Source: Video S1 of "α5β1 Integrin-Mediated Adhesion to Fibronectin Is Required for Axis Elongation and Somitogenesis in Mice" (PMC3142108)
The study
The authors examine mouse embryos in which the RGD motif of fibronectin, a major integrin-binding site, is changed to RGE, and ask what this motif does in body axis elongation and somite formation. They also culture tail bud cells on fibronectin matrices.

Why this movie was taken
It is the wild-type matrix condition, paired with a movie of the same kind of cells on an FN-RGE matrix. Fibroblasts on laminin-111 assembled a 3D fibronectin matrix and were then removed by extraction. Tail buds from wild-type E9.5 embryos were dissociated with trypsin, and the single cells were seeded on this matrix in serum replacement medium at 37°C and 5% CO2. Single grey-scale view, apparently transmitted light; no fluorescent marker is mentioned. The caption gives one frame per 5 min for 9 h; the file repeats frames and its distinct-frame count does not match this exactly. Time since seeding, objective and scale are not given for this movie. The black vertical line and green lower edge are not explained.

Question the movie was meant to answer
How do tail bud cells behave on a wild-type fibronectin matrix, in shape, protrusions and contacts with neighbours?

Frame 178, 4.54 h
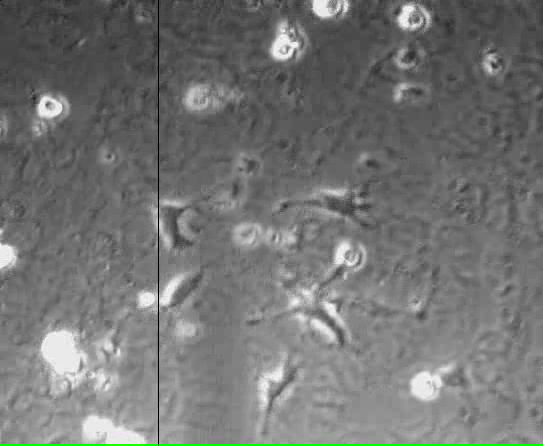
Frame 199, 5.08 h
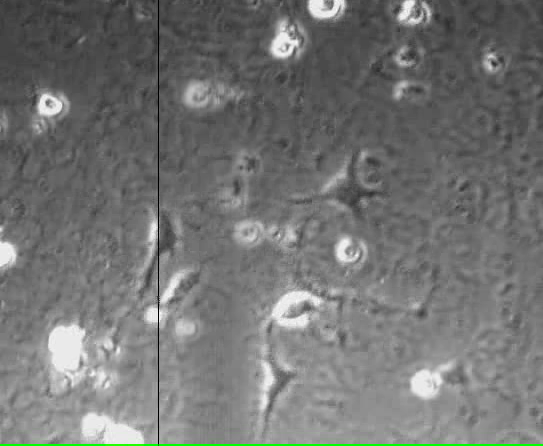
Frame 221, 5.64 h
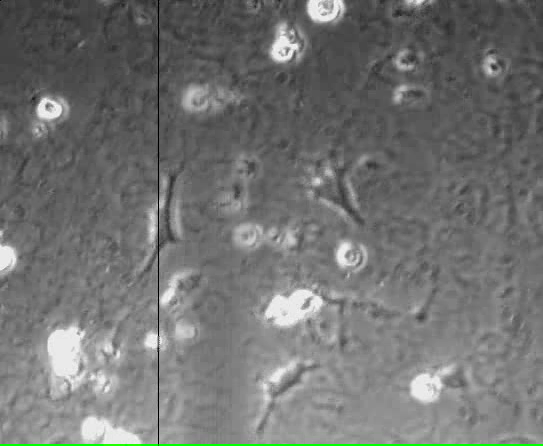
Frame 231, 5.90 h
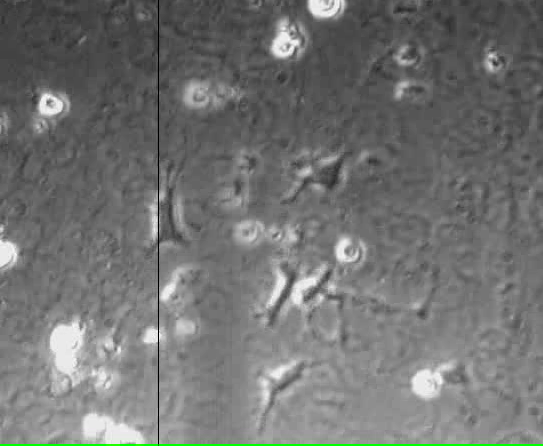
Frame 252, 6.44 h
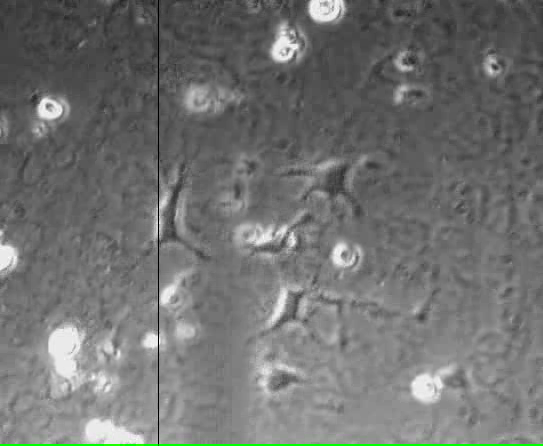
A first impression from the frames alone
A spread cell loses its processes without dividing, becomes a rounded ring-edged body and stays so to the end. Seen: this cell is a tapered spindle at 3.6-4.36 h and a short oval at 4.54-5.4 h. It becomes thicker and rounded by about 5.9-6.15 h, then stays an almost unchanged ring-edged body to 9.00 h, with no arms and no daughters. The notes stop following it, and the summary treats unspread cells mainly as cells that never attached. Inference: on RGD-intact matrix, spreading can be lost lastingly, so some round cells may once have been spread. Death, anoikis-like detachment, quiescence or a non-dividing rounded state are possible. The contrast with the dividing cell, whose daughters re-spread within minutes, makes this a separate route to rounding.

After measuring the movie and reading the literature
One embryo cell collapses, fades and probably dies
One of five stretched mouse tail bud cells on normal fibronectin shortened in about half an hour, turned grainy and pale over the next hour and a half, and left an almost unchanging ring-like remnant, which looks more like a single cell dying than a living cell rounding up for good, though no death marker was used.

A tail bud cell that has spread on fibronectin can round up to divide, or because it is failing. The first reader saw a spindle beside the black line lose its arms and end as a static ring, and proposed a lasting, non-dividing loss of spreading. No death marker exists for this movie, so life or death of the remnant is untested.

The event is real and happens in 1 of 5 spread cells. After removing repeated frames and correcting drift, about 122 distinct images remain. The cell is 76-79 px long from 3.6 to 4.3 h, then about 33 px by 4.7-4.9 h. No daughters appear and it does not re-spread.

What follows is not ordinary rounding. The oval becomes mottled and pales in place: median dark pixels fall from 327 to 44, while the other spread cells keep or gain theirs. From about 5.4 h a small ring appears at its lower-left pole and enlarges by about 6.2 h, leaving a granular lobe at the other end. From 6.5 h the ring body matches its final image at 0.96 or better; two motile cells in the same test gave 0.50-0.92 up to 8.05 h, an inert body 0.97-0.99. The dividing cell looks different: a fully bright ring at about 5.4 h, two cells by about 5.9 h.

Three measurements count against death. The bright crescent does not fade, the ring interior brightens from 0.98 to 1.15 of background, and image-to-image change overlaps that of a live cell. A living rounded cell therefore stays possible, about 20%. A hidden second object, about 10%, also remains because the ring emerges off-centre. The bright particle that leaned on the cell separates at about 5.1 h and is not the end product.

My reading is death of this one cell, about 65%, resembling label-free descriptions of dying adherent cells (PMC6994697). Mode and cause are open. Two of 9 round bodies in this movie also dim in place, and 2 of 15 bodies in the RGE movie end in a related way, so nothing ties the event to the RGD-intact matrix.

The source paper prints both ends without comment: Fig 5C shows the spread cell, Fig 5D the ring body. It says only that survival did not differ between matrices. In dispersed zebrafish tailbud cells on fibronectin, 7% did not survive 10 h (PMC4803185), so an occasional death is expected.

The useful point is modest: at least one round body at 9 h was once spread. A viability dye with a caspase reporter would settle the rest.

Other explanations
1. A living cell that rounds for good (quiescent, or weakened adhesion): about 20%. For: stays attached, crescent near saturation, ring interior rises to 1.15 of background. Against: mottling, granular leftover lobe, near-static shape.
2. A different round object under or beside the spindle is uncovered while the spindle cell dies, thins or leaves: about 10%. For: the ring appears off-centre at one pole, and its place was covered before. Against: it enlarges over 5.4-6.2 h, the match before 3 h is only 0.33-0.64, and the oval fades in place with nothing seen leaving.
3. The bright particle is the final body: about 3%. Against: it separates at about 5.1 h and stays visible beside the ring.
4. Mitotic rounding or failed division: 1-2%. Against: no overall brightening, no furrow, about 1.5 h, unlike the true division.
5. Focus, codec or line artefact alone: under 1%. An inert neighbour stays 0.97-0.99 through the event and other cells keep their dark signal.
Cause untested: particle contact (about 2-5 h), contact by the compact cell's process (after shortening), phototoxicity, trypsin damage, loss of survival signals.

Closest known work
Nearest, opened: PMC6994697 (passages): label-free imaging of adherent prostate cell lines dying after drugs; apoptosis (area loss, rounding, blebbing) and lytic death (blebs, swelling, still attached). Same kind of shape changes; differs in cell type, drug induction, quantitative phase and fluorescent death markers.
PMC4803185, opened (passages): single zebrafish tailbud cells, trypsin-dispersed on fibronectin-coated glass; 7% did not survive a 10-h recording. Same kind of preparation and occasional death; differs in species, substrate, medium, and the passages read do not describe the shape changes.
PMC3142108, opened: same movie; both ends visible in Fig 5C-D, transition not described.
PMC7737702 (correction on RGE and integrin binding): search result only, not opened.
Left as new: only this single cell's course in a mouse tail bud culture on a cell-derived fibronectin matrix, an example of a known kind of event.

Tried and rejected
- Mask-based cell length after 6 h: follows specks.
- Box-change activity as proof of inertness: a live bottom cell scores the same.
- Total loss of brightness as a death sign: came out against the claim; bright pixels do not fall.
- 'Different cell moved in' and 'particle became the body': looked for in each distinct image from about 4.2 to 6.2 h and in a sample afterwards, not seen.
- Rates of lasting rounding: only counts by eye are given; many bodies are already round at frame 1. Two Video S2 windows and one Video S1 window held no cell and were dropped.
- Searches on tail bud culture death, label-free death, PSM survival, RGE and anoikis, and alpha5-null mesoderm gave no description of this event.

